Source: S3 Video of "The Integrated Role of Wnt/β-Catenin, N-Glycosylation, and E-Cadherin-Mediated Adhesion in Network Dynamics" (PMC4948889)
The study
The authors build a numerical model linking Wnt/β-catenin signalling, protein N-glycosylation and E-cadherin adhesion, and test it in MDCK (dog kidney epithelial) cells with biochemistry and scratch-wound assays.

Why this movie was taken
It is one of four conditions, with or without added Wnt3a and with or without the inhibitor ICG-001. Here confluent MDCK II-G cells, serum-starved and then grown about 3 days in control conditioned medium (no added Wnt3a) with 10 µM ICG-001, were scratched with a pipette tip. ICG-001 binds CBP, a transcriptional co-activator, and blocks β-catenin/TCF-driven transcription. The cells express GFP-tagged E-cadherin, a cell-cell adhesion protein, shown in grey. Single panel, the leading edge of the sheet, spinning disk confocal with a 10X objective; one frame every 30 min, clock from 00:00 to 14:30 (hours:minutes). Scale bar 100 µm. In the first frame the cell-free wound is at left and the sheet at right.

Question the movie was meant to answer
How do the edge and the cells behind it move after scratching when ICG-001 is present without added Wnt3a, in speed, direction and coordination?

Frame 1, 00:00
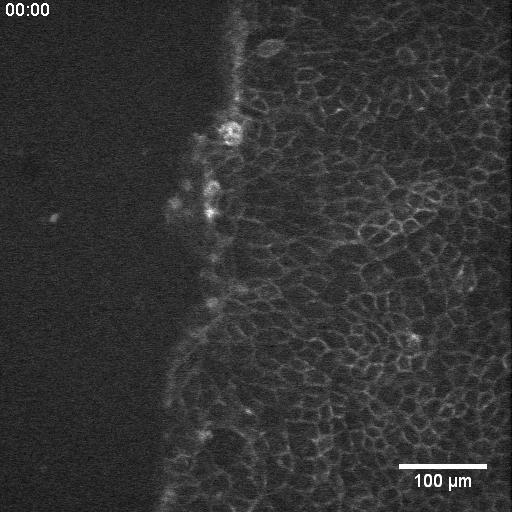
This MDCK sheet is a confluent kidney epithelium that has just been torn by the pipette tip. E-cadherin on neighbouring cells binds across each contact and, through β-catenin and α-catenin, couples to actin, so pulling by one cell can be passed to the next. β-catenin also enters the nucleus and drives TCF target genes with CBP. ICG-001 blocks that second role. One such target is the N-glycosylation gene DPAGT1, and less glycosylated E-cadherin forms more mature, actin-linked junctions in other epithelial cells (PMC4038253), so in the authors' model the drug should make junctions more stable. In other MDCK wounds, edge cells extend lamellipodia and followers are drawn along through their junctions; the test here is how fast and how cohesively that happens.

E-cadherin-GFP outlines a continuous mesh of cells, so adhesion behind the wound is intact. Cells deep in the sheet are mostly small and tightly packed, while many nearer the wound are larger or elongated, perhaps from uneven density before scratching or early relaxation after it. The margin is ragged, with a diffuse bright rim. Its largest rounded bright body already contains small outlined cells, so it is probably a crowded or folded piece of sheet; the other bright bodies may be damaged cells. No protrusions are evident, but junctional GFP would show thin lamellipodia poorly.

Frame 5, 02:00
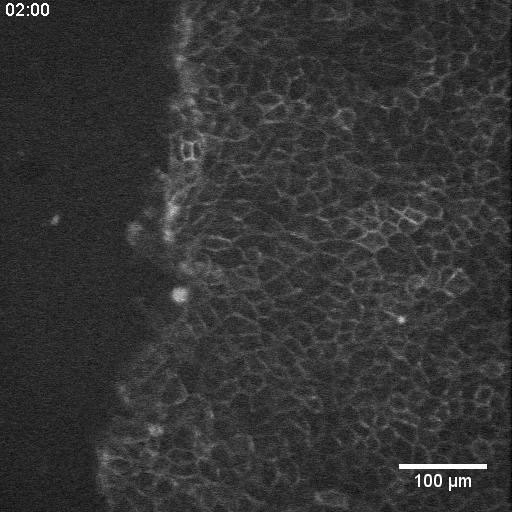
The sheet is now closing the wound as a connected front, with edge cells crawling and their neighbours stretching behind them. Over two hours most of the margin advances about 40-65 µm (roughly 20-30 µm/h), least near the notch. This is too fast for division to explain, so spreading and migration must dominate; lamellipodia are probably pulling.

Motion fades with depth: cells within about 75 µm of the margin move about 23 µm/h, those 150-225 µm back about 14 µm/h, and those beyond about 225 µm only 4-6 µm/h. That difference has to be taken up by cell stretching and, probably, thinning, and cells behind the middle of the edge lie elongated toward the gap. The E-cadherin mesh shows no tears, so junctions hold under this strain and probably transmit the pull. Stable adhesion would predict this, but untreated cells filmed in the same study show the same lag with depth, so it is no sign of ICG-001.

The crowded clump at the margin unfolds into small cells with sharp E-cadherin contacts and travels with the front. Beside it, a very bright rounded body flattens into the rim, so crowded tissue is being taken back into the moving edge.

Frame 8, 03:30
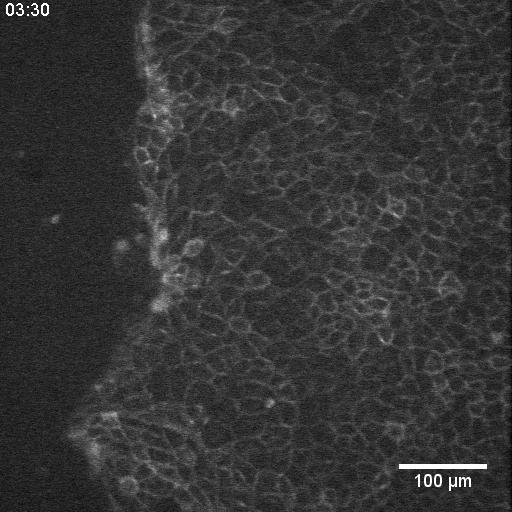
The sheet's pull now reaches deep cells, while its front becomes uneven and part of it organises into a finger. Cells 225-300 µm behind the margin shift about 23 µm in 90 minutes (15 µm/h, against 6 µm/h before), and those 300-400 µm back about 15 µm (10 µm/h, against 4), so the early motion gradient is largely flattened. In other MDCK sheets, velocity waves also travel backward from the front (PMC5990758); strain passed through E-cadherin-actin links is a likely carrier, although deep cells may also crawl.

Over the same time the margin above the notch advances about 35-47 µm (23-31 µm/h), while the stretch just above the notch manages only 10-15 µm. Below the notch, the blunt lobe sharpens into a tip that gains about 35 µm, and the edge beyond it lags. Cells behind this tip now lie elongated along lines converging on it, as expected if a few leading cells pull followers, although no leader lamellipodium is resolved. A bright body just ahead of the margin moves forward about 15 µm while debris farther out stays put, so it is probably carried or pushed by unlabelled protrusions.

The clump's small cells rearrange, and one pair of bright-bordered cells reaches the margin. The mesh stays continuous: the front is uneven but still cohesive.

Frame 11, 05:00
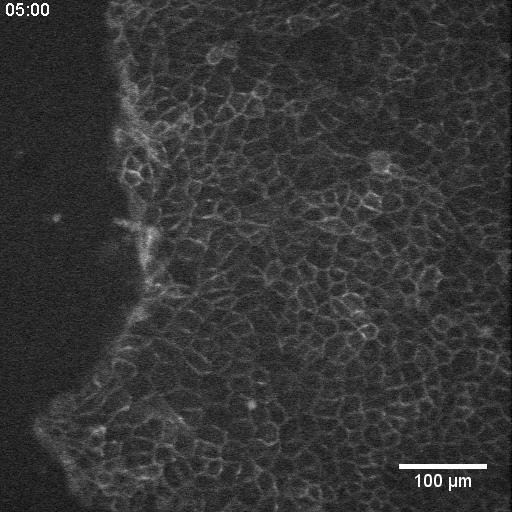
Front and interior now move at similar speeds, because the margin slows while deep cells keep the pace they had gained. Cells 150-300 µm behind the margin shift about 22 µm in 90 minutes (15 µm/h) and those 300-400 µm back about 18 µm (12 µm/h). The margin above the notch slows to about 15-30 µm (10-20 µm/h), and the notch itself barely advances. This fits a sheet whose cells are linked through E-cadherin and actin, although deep cells may also crawl with cryptic lamellipodia, as in other MDCK sheets.

The finger keeps its pace, its tip gaining about 40 µm (26 µm/h), and cells along its upper flank lie elongated toward the tip. Cells near the margin are also drifting sideways toward the finger, by about 16 µm within 75 µm of the edge: the clump's bright-bordered cells form a compact cluster that slides along the margin more than it advances. A few interior cells round up, and some pairs suggest division, but too few to drive closure. The mesh shows no tears. The bright body ahead of the margin has vanished, so its earlier movement is weak evidence for protrusions.

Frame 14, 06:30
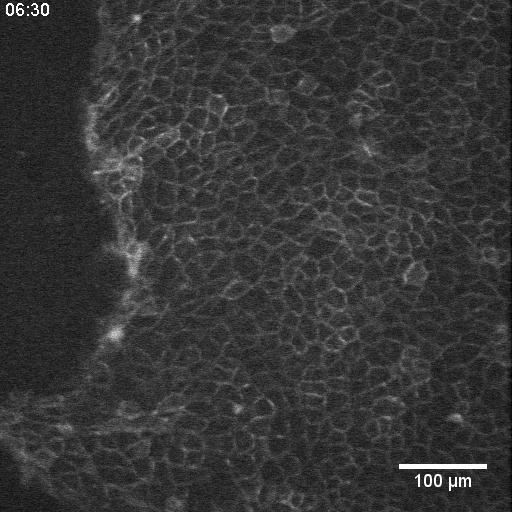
The sheet is becoming less even along its length: its finger runs ahead while tissue behind the notch almost stalls. The finger's tip gains about 37 µm in the first hour, faster than the earlier 26 µm/h, then leaves the field, so its speed can no longer be followed. Behind it, cells lie stretched along the finger's axis and those at its base move about 25 µm/h, as expected if E-cadherin contacts carry pull from the tip. A bright body on its upper flank slides along the margin toward it, suggesting that edge material is drawn that way.

The earlier slowing above the notch was temporary: part of that margin gains about 30-40 µm (20-27 µm/h) and forms a second, blunter bulge, with slender cells slanting toward it. Cells roughly 150 µm behind the bulge move about 15-24 µm/h, but those behind the notch only about 4-9 µm/h, and the notch margin itself gains 15-20 µm. Deep cells shift about 10-17 µm in 90 minutes, with a marked lull from 05:00 to 06:00 (7-9 µm/h) before they speed up again. The mesh stays untorn, so adhesion accommodates these differences; this fits stable junctions but cannot by itself show an ICG-001 effect.

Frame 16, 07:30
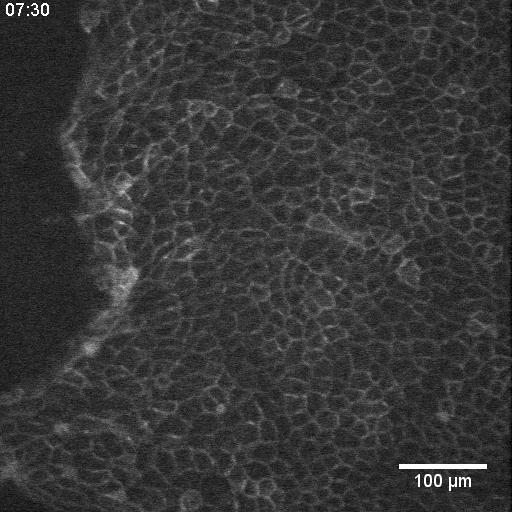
The sheet keeps closing as a connected unit, but its front now moves more sideways than forward. Cells within about 75 µm of the margin shift about 33 µm toward the finger in this hour and only about 15 µm into the gap; 75-150 µm back the sideways shift is about 17 µm, and beyond 150 µm it is about 5 µm or less. The second bulge gains about 27 µm and sharpens, while the margin farther above it gains only 10-20 µm. In the notch, the front advances roughly 17-25 µm. The bright mass there, which grew from bodies in the rim and is separate from the earlier clump, slides along the edge toward the finger, with the clump's bright-bordered cells strung out just behind it. The bright body on the finger's flank moves about 34 µm the same way. Pull from the finger, passed sideways through E-cadherin contacts, is the probable cause, although cells steering their own crawling could produce the same pattern.

The finger widens as its lower flank moves out about 25 µm, and cells at its base look less stretched, perhaps because followers have caught up. Deeper landmarks advance 8-19 µm. Behind the bulge, one rounded cell becomes a bright-bordered pair, probably a division, while the surrounding mesh stays intact.

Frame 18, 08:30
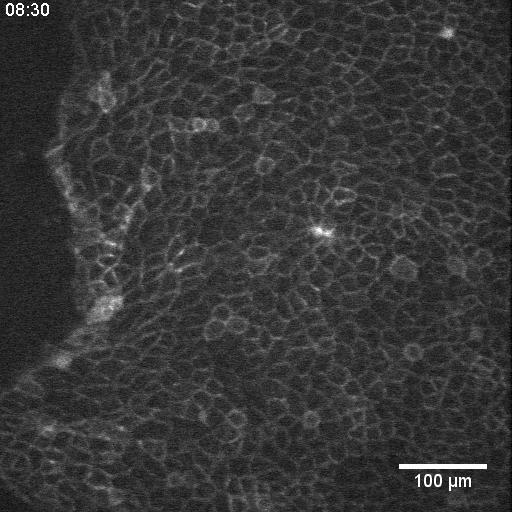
The sheet is now filling its notch, and its deep cells have caught up with the front. Cells 225-400 µm behind the margin advance about 20 µm in the hour, against about 17 µm for those nearest the gap, so the forward lag with depth has gone.

The sideways drift toward the finger continues: about 28 µm near the margin, 15 µm at 75-150 µm back and 8 µm at 150-225 µm. In the notch, the margin advances roughly 15-27 µm, while the bright mass and its neighbouring bright-bordered cells travel about 35-38 µm, mostly along the edge. Bright contacts behind the second bulge shift about 20-25 µm, also largely toward the finger, whereas a landmark deeper in the sheet moves about 21 µm almost straight toward the wound. The bulge's tip itself veers this way. Pull from the finger, passed through E-cadherin-actin links, remains the best explanation, but steered crawling could produce the same pattern.

Just behind the notch, bright contacts that lay roughly parallel now radiate from a point, suggesting that neighbours are remodelling junctions without parting. Deeper in, an elongated bright body condenses into a compact, intense spot, possibly a dying or extruded cell. Several rounded cells may be preparing to divide. The surrounding mesh stays continuous.

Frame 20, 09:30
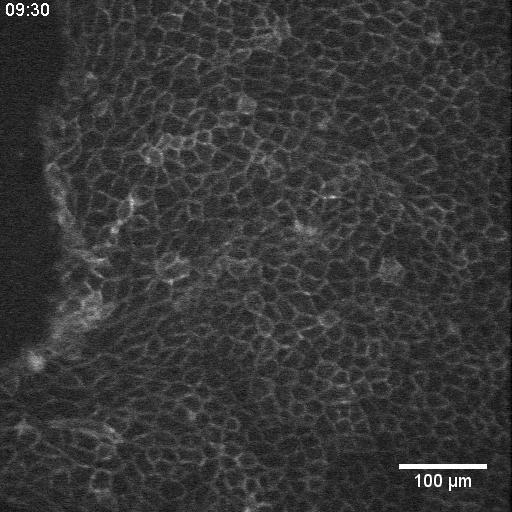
The sheet is evening out its front: lagging edge cells catch up while the second bulge stops leading. The bulge's tip gains almost nothing forward and slides about 15 µm toward the finger. The margin just above it advances roughly 20 µm, and the notch near the bright mass about 25-30 µm. There the mass loosens and spreads across the notch, so spreading of crowded cells probably helps fill it, along with pull from the finger. The finger-flank body travels about 28 µm.

The diagonal drift behind the edge persists but has roughly halved near the margin, to about 13 µm. The deepest cells are now the fastest: those more than 400 µm back advance about 22 µm, against 13-17 µm elsewhere, the reverse of the early gradient. Followers are therefore closing up behind a slower front, and cells behind the bulge look more polygonal, perhaps as stretch relaxes, although a focal shift could contribute.

The intense interior spot dims and splits into two faint patches after neighbours' contacts converge on it, but does not vanish. The collapse and convergence fit extrusion, which takes about an hour in MDCK sheets (PMC7810754), without proving it; the mesh stays continuous there. The contacts radiating behind the notch now outline a compact group of cells, so that arrangement was transient.

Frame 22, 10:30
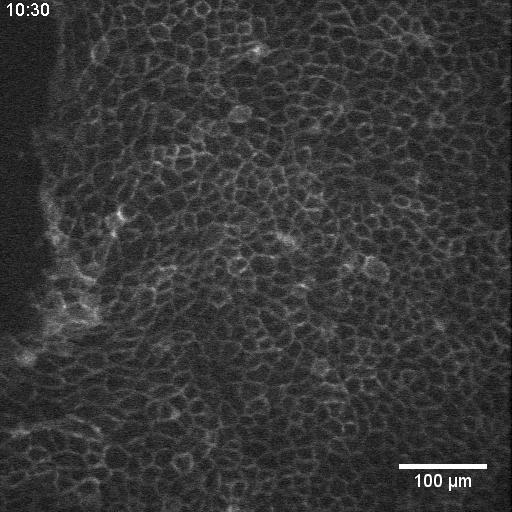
The sheet still closes as one unit, and its interior still moves as fast as the front or faster. The bulge and the margin above it gain only about 8-14 µm this hour and the notch margin about 15-23 µm, whereas cells more than 300 µm back advance about 14-15 µm, up to about 21 µm behind the bulge, where tissue nearer the margin makes only 7-10 µm. Earlier stretch is therefore probably being taken back up: followers crowd in behind the slow margin, and cells there look compact and polygonal. Unlabelled lamellipodia could hide some edge advance.

The sideways pull weakens at the finger's flank: the bright body there stalls, then moves about 12 µm. The notch mass keeps loosening. Cells near the margin elsewhere still drift about 18 µm toward the finger. Behind the notch, a bright contact slides about 20 µm diagonally and closes on a second bright junction, while the small cell beside them narrows and brightens. Local contraction or early extrusion would fit; neither is proven. Neighbouring contacts remain joined, so adhesion accommodates the change. Deeper in, the remnant of the earlier intense spot persists as a faint patch carried with its neighbours. A few cells round up, suggesting occasional division.

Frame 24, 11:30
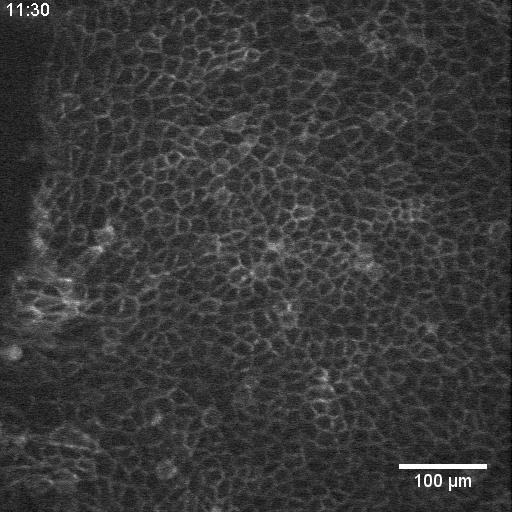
The sheet is now closing fastest in its notch, where formerly crowded cells spread straight into the gap instead of sliding sideways toward the finger. The bright mass's leading side gains about 28 µm this hour and its rear about 20 µm, so it lengthens. Its E-cadherin contacts resolve into cells elongated along the advance, as expected if its front cells crawl and pull those joined behind. The finger-flank body also moves nearly straight, about 17-20 µm.

The bulge gains under about 10 µm, while the finger's base makes about 17 µm. Deeper landmarks shift about 8-20 µm, several diagonally, so the interior no longer outpaces the whole front. Behind the notch, the two bright junctions travel diagonally about 21-23 µm without merging, weakening the earlier suggestion of extrusion there.

Deeper in, contacts again converge on one bright spot. It is the same site where a cell condensed at about 08:00: the remnant dimmed, moved with the sheet and is now brightening. A cell that had been cleanly expelled should not leave this, so a retained corpse or a lasting rosette of neighbours is more likely. A rounded cell becomes a bright-bordered pair, probably a division. Finger contacts fade, but thinning or focus could explain that; no tear is visible.

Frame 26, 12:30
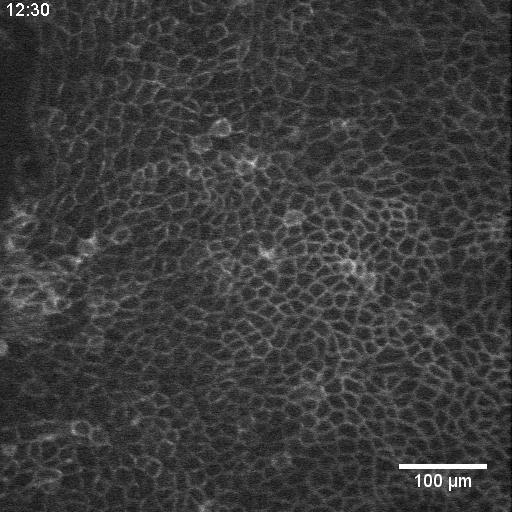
The sheet's front evens out further: the second bulge resumes its advance, and its crowded rim spreads. Bright margin contacts there move about 30 µm, mostly in the second half hour, and a narrow rim opens into several outlined cells. As in the notch mass, release of crowded cells toward free space, helped by crawling, is a likely cause. Between this rim and the lagging margin above it, a small dark pocket, as dim as the open wound, is being surrounded; it is probably a trapped bit of gap, though a very thin cell could look the same.

The notch mass's rear gains about 20 µm while its front reaches the edge of the field. Its cells look rounder and less stretched, so the earlier elongation was temporary. Some cells near the finger's base also become rounder, suggesting that followers are catching up. The two bright junctions still travel diagonally, about 23-28 µm, without merging.

Motion fades with depth again: cells up to 300 µm back move about 15-18 µm, those beyond 400 µm only about 6 µm. Deeper in, the persistent spot brightens, drifting about 10 µm with contacts still converging on it. Nearer the wound, an elongated bright cell rounds up, perhaps before division. The interior mesh looks sharper, probably from focus rather than stronger adhesion, and shows no tears.

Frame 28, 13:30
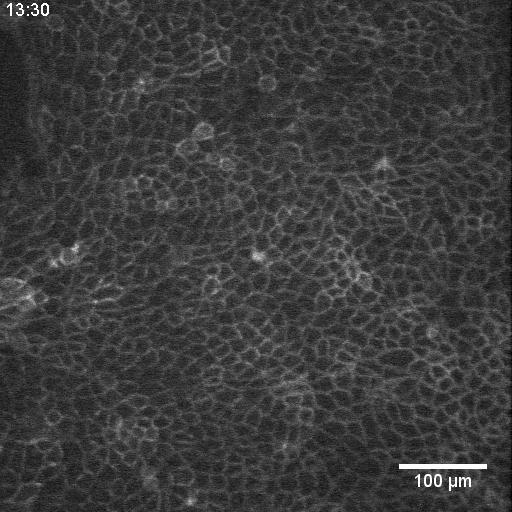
The sheet keeps filling the gap, with the front again clearly outrunning the deep cells. Cells up to about 225 µm back advance about 20 µm, those 300-400 µm back about 8 µm, and the deepest hardly move or lose common direction. The second bulge's bright rim leaves the field, as does most of the notch mass, whose rear gains about 25 µm. The margin farther above advances only about 15 µm at most, and in places not at all, so visible gap remains mainly there, along with the small dark pocket, about 15-20 µm across, now ringed by faint cells.

The two bright junctions separate slightly, flanking a rounded small cell, which further weakens the merging or extrusion idea. The persistent interior spot is compact and bright and drifts about 10 µm.

Two further intense spots appear at 13:00. In one, deeper in the sheet, an elongated cell seems to condense and neighbours' contacts converge on it, the same sequence as at 08:00, so cell death or extrusion is possible. The other has gone by 13:30 and leaves an intact mesh. The cell that had rounded up becomes a bright-bordered pair, probably a division. Several others round briefly, probably for mitosis, although daughters are unclear. The mesh stays untorn, so adhesion accommodates this remodelling.

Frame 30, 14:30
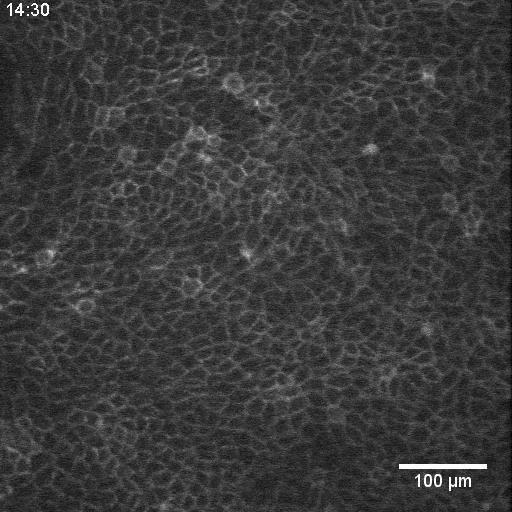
The sheet has nearly closed the gap within this field, and it still pulls deeper cells along as an untorn epithelium. The lagging margin gains about 15-20 µm this hour, its cells lying slender and parallel to the edge, and the small dark pocket beside it persists without closing. Cells up to 225 µm back advance about 22-26 µm, those 300-400 µm back about 11 µm and the deepest about 6 µm, so motion fades with depth. The two bright junctions move mostly straight into the wound, the leading one about 36 µm and the trailing one about 28 µm, so the tissue between them stretches. The convergence that appeared at 13:00 drifts about 22 µm diagonally toward the lagging margin, so direction varies locally.

Nearer the wound, another cell turns into an intense compact spot at 14:00 and dims by 14:30, much as the first did at 08:00-09:30. Neither older convergence has disappeared, so clean extrusion remains unproven. A group of bright contacts deeper in fades, perhaps through remodelling or focus.

Overall, these ICG-001-treated cells close the wound cohesively, with changing local leaders. That fits stable junctions, but untreated cells filmed in the same study also stay joined and close their wound about twice as fast, so slowness, not cohesion, is what sets this sheet apart.

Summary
MDCK cells form an epithelium in which E-cadherin joins neighbours and, through catenins and actin, can pass pull between them. In the authors' model, blocking β-catenin/CBP transcription with ICG-001 lowers DPAGT1 expression and E-cadherin N-glycosylation, making junctions more stable.

After the scratch, this sheet advanced without visible tears. In the first two hours its edge led (about 23 µm/h) and cells beyond 225 µm lagged (4-6 µm/h), so cells between stretched. By 03:30 deep cells had sped up to 10-15 µm/h. A finger grew from about 03:00 and left the field after 06:00; a second, blunter bulge formed by 06:30, while tissue behind the notch almost stalled. Cells near the margin drifted sideways toward the finger, most strongly from 06:30 to 08:30 (about 30 µm/h). From 07:30 to 10:30 the interior matched or outpaced the slowing front, and cells behind it became more polygonal. The notch filled as its crowded cells spread. By 14:30 the sheet occupied nearly the whole field, with motion again fading with depth. The opposite edge never appears, so true wound closure was not seen. Divisions looked too few to drive the advance.

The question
With ICG-001 and no added Wnt3a, the sheet moves steadily, unevenly and cohesively. The edge above the notch advances about 130 µm by 05:00 (26 µm/h), then averages about 8-14 µm/h to 11:30. The finger gains about 25-38 µm/h until it leaves. Cells several hundred micrometres back move 4-6 µm/h at first, then mostly 8-22 µm/h. Neighbouring cells share a direction throughout, mainly into the wound with diagonal drift toward the finger. The frames at 00:00, 05:00, 08:30 and 11:30 show this best.

Beside the other conditions, this sheet is slow but not unusually coordinated. Over the first three hours the median edge speed is about 23 µm/h here and 20 µm/h with ICG-001 plus Wnt3a, against 43 µm/h in untreated and 37 µm/h in Wnt3a-treated cells. Untreated cells reach the far side of the field along half the front by about 05:30. All four sheets stay joined, show deep cells lagging at first and have similar alignment of motion. ICG-001 therefore goes with slower advance, but this is one wound per condition with unmatched starting shape and density, and nothing in the movie reports glycosylation, junction stability or transcription.

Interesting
1. Crowded, bright-bordered cells at the margin slid along it, then spread across the notch (05:00-11:30). They came from bright bodies and a clump already at the torn edge at 00:00. Folded or compressed edge tissue may supply cells for lagging regions. The spreading is clear; the role is moderately likely. Mosaic nuclear labelling with 3D imaging, or laser removal of the clump, would test it.

2. The front above the finger moved more sideways than forward from 06:30 to 08:30, and the drift reached about 150 µm behind the margin, so a finger may recruit neighbours as well as followers. In other MDCK sheets, leader territory is limited by how far force is transmitted between cells (PMC6110746). The drift is well supported; its mechanism is uncertain. Cutting the finger's base should stop it if junctions carry the pull. Traction-force imaging and a lamellipodial actin reporter would separate pulling from steered crawling.

3. A cell condensed into an intense spot at 08:00, neighbours' contacts converged on it, and the remnant travelled with the sheet until 14:30. A deeper spot that appeared at 13:00 repeated the condensation and convergence, and a cell nearer the wound brightened and dimmed similarly at 14:00. MDCK extrusion takes about an hour (PMC7810754), so the onset fits extrusion, but a six-hour remnant suggests a retained corpse or lasting rosette; confidence is low. Persistent compact spots also occur in untreated cells, so they are not specific to ICG-001. Faster 3D imaging with myosin, nuclear and caspase reporters would distinguish these.

